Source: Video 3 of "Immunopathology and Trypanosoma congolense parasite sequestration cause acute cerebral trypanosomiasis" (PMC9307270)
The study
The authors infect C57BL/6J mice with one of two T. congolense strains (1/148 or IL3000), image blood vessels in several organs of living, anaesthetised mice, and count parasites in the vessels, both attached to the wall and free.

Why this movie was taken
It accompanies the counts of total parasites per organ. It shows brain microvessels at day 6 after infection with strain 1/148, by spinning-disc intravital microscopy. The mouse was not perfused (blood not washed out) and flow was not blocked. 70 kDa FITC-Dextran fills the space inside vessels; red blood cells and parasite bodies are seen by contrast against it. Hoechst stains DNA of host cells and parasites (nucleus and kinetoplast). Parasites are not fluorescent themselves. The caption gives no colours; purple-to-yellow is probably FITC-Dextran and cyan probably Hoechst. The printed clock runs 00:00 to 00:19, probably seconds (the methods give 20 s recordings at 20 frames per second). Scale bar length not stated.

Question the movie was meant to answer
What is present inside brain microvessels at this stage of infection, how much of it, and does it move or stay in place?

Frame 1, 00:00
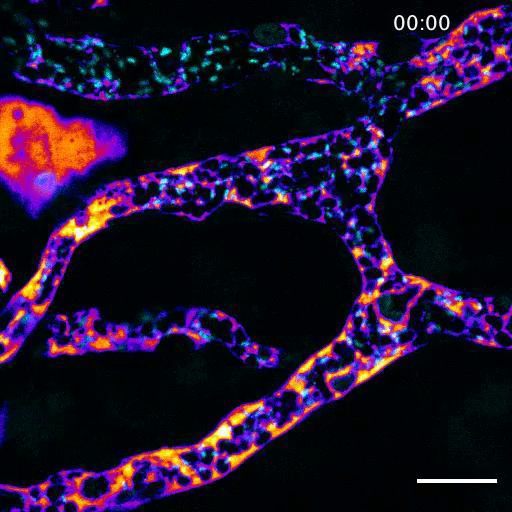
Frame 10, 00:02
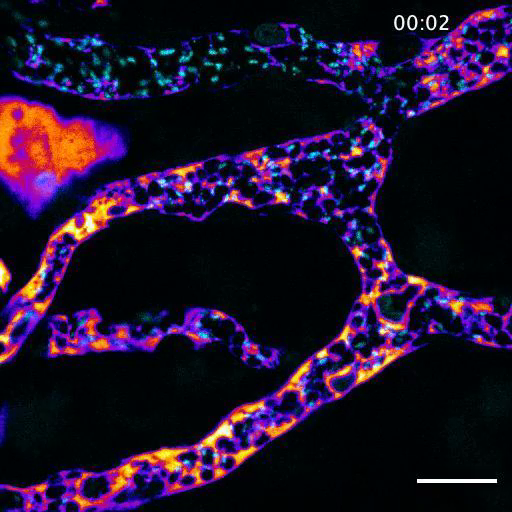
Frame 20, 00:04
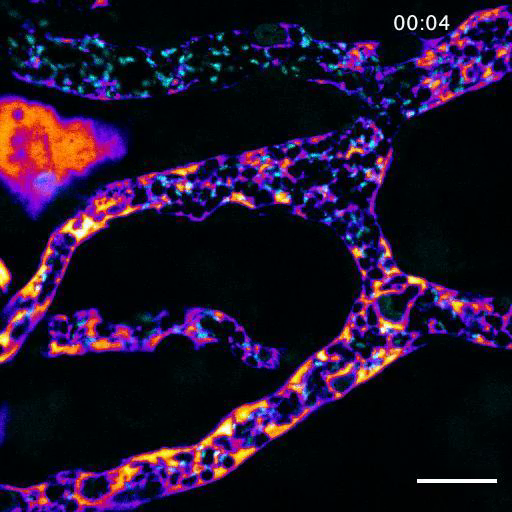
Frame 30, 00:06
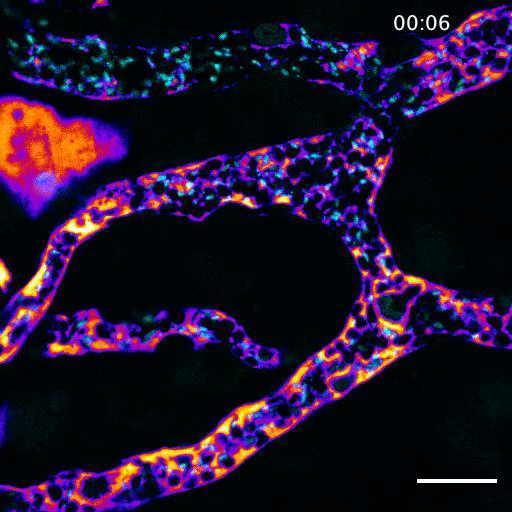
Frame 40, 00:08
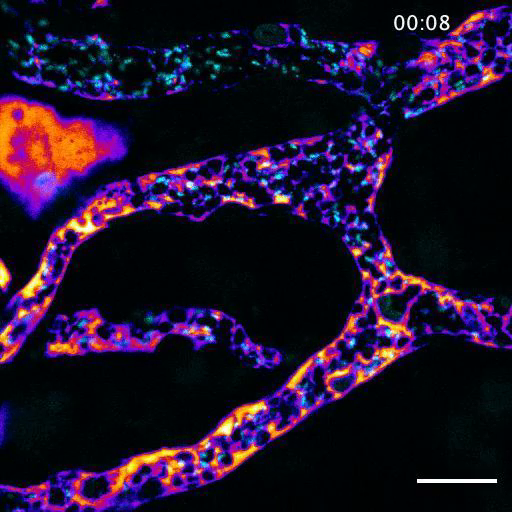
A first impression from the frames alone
Hoechst spots gather into clusters and a cross-lumen band without an obvious increase in number. Frames show: spots that are fairly scattered at 00:00 form tighter bunches from about 00:08, including a band across the lumen at 00:13-00:16 that loosens by 00:19. Notes found the spot total nearly unchanged and no net flow. Established: small Hoechst spots in anucleate mouse red cells are foreign or leukocyte DNA, and T. congolense can adhere to cells through its flagellum. Inference: parasites may be self-assembling by mutual adhesion, anchoring at favoured wall sites, or motility-driven clustering in stagnant blood. A stasis-triggered, reversible assembly within seconds would be a new view of how sequestered foci start.

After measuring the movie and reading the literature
Parasites band between packed red cells, cause untested
In one crowded brain vessel of one infected mouse, parasite DNA spots and plasma dye become concentrated together in one band over about 15 seconds, but places in two neighbouring vessels change as much, so this looks like ordinary cell shuffling and self-assembly is not shown.

First, what is missing: no test here can identify the cause. Red cells are unlabelled, there is one optical plane, parasite contacts are not visible, and the band is a single event in one mouse.

Something is seen. Only 20 of the 99 frames are distinct. From about 8 s two lanes of spots in the top vessel merge into a cross-lumen band. Hoechst there rises by 19%, the neighbouring stretches lose nearly half, and total signal changes by 3%. Detected spots in the band rise from 10 of 69 to 17 of 69, in 15% of the lumen. The loosening at the end is slight: the band/flank ratio remains 3.2.

Spacing statistics are equivocal. Nearest-neighbour distance has no trend; pair correlation moves from more even than chance to about chance. But a planted control shows that even half of all spots in the band would barely exceed chance in this test, because merged spots are lost. Spacing therefore does not exclude crowding.

The case against self-assembly rests on other measurements. Plasma dye becomes enriched in the band with the parasites (r 0.94, 1 band), as flanks become free of both dyes. A locus in the lower vessel (2.7) and an edge locus in the middle vessel (4.0) gather as strongly as the band (2.5), although these vessels are curved and the measure is rough. The middle vessel has nearly the same span of coarse patchiness. Depth also contributes: dim spots in the flanks increase and then recover.

The best reading, about 60% and inferred, is crowding: red cells pack into some stretches and parasites occupy plasma spaces between. Against it, neither dye clearly changes first, FITC flow does not match, and coupling of the dyes is weaker elsewhere. Movement through the section is the main rival (20%); parasite adhesion remains possible (10%).

Of five other movies, only Video 1 is a usable test; it shows clumps from the start without steady tightening. The source counts free and attached parasites and shows dense spots in still images (Figs 1, 5, 6), not gathering over seconds. Nearest known work shows T. congolense tumbling in place in mouse blood and T. brucei moving between red cells. Six searches found no paper on parasite-plasma banding, a limited test. What is left as new is one small band. Fast z-stacks with labelled red cells and immobilised parasites would decide.

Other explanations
(a) Cells moving through the optical section as main cause: about 20%. For: dim spots 32 -> 52 with bright ones 30-43, and flank median brightness 91 -> 35 at 16 s then 82 at 19 s; both dyes could change with depth. Against: two lanes are seen to merge sideways. Stage focus was steady by wall position and dye-pool sharpness; sharpness inside the fixed nucleus did fall, 2.8 -> 2.3 (peak 3.5), so a small change is not excluded.
(b) Parasite-to-parasite adhesion or self-assembly: about 10%. For: more spots in the band at the end (10 -> 17) and a pair test too weak to exclude it. Against: comparable gathering in other vessels; plasma dye gathers with the spots; no contact is visible.
(c) Anchoring at favoured wall sites: about 7%. For: wall attachment for hours and perfused patches in the source. Against: the band crosses the lumen and spots rearrange (Hoechst correlation 0.54 at 5 s, 0.26 at 19 s).
(d) Display or repeated-frame artefact: about 3%. Repeats removed; saturation <0.7%.

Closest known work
Nearest, opened: PMC4752354 (passages). T. congolense in mouse blood films: 78-92% tumbling cells staying within about a body length over seconds; weak swimmers suited to adherence in low flow. Same: local movement among red cells. Left as new: one band in a living vessel where parasites and plasma become concentrated together.
PMC3499580 (opened at passages): T. brucei displaces red cells and moves in the spaces between them. Same: crowding physics. Differs: species, in vitro, no segregation.
PMC9307270 (source, opened): same vessels; static density and wall attachment, no second-scale gathering.
PMC11865532 (opened at keyword passages): T. congolense adhesion in engineered microvessels; passages found describe no forming clusters.
Search abstracts only: PMC2813273, PMC4214818 (social motility of T. brucei insect stages); PMC7846779, PMC5554189 (red-cell stacking).

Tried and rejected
My first claim that spots are 'never more clustered than chance' was dropped as proof: the planted control shows that spot merging hides real enrichment. Nearest-neighbour distance: no trend. Optical flow: Hoechst in the left of the band moves right 5.7 px in the first half, right side -0.7, FITC unmatched. Band width hardly responds to artificial compression, so little weight. Focus drift as main cause not supported by wall, pool and band sharpness; the larger nucleus fall in a check came mostly from neighbouring spots (view). Change-map correlation of Hoechst with FITC at 3-5 px was weak in the top vessel (0.13-0.23), 0.45 at 8 px.

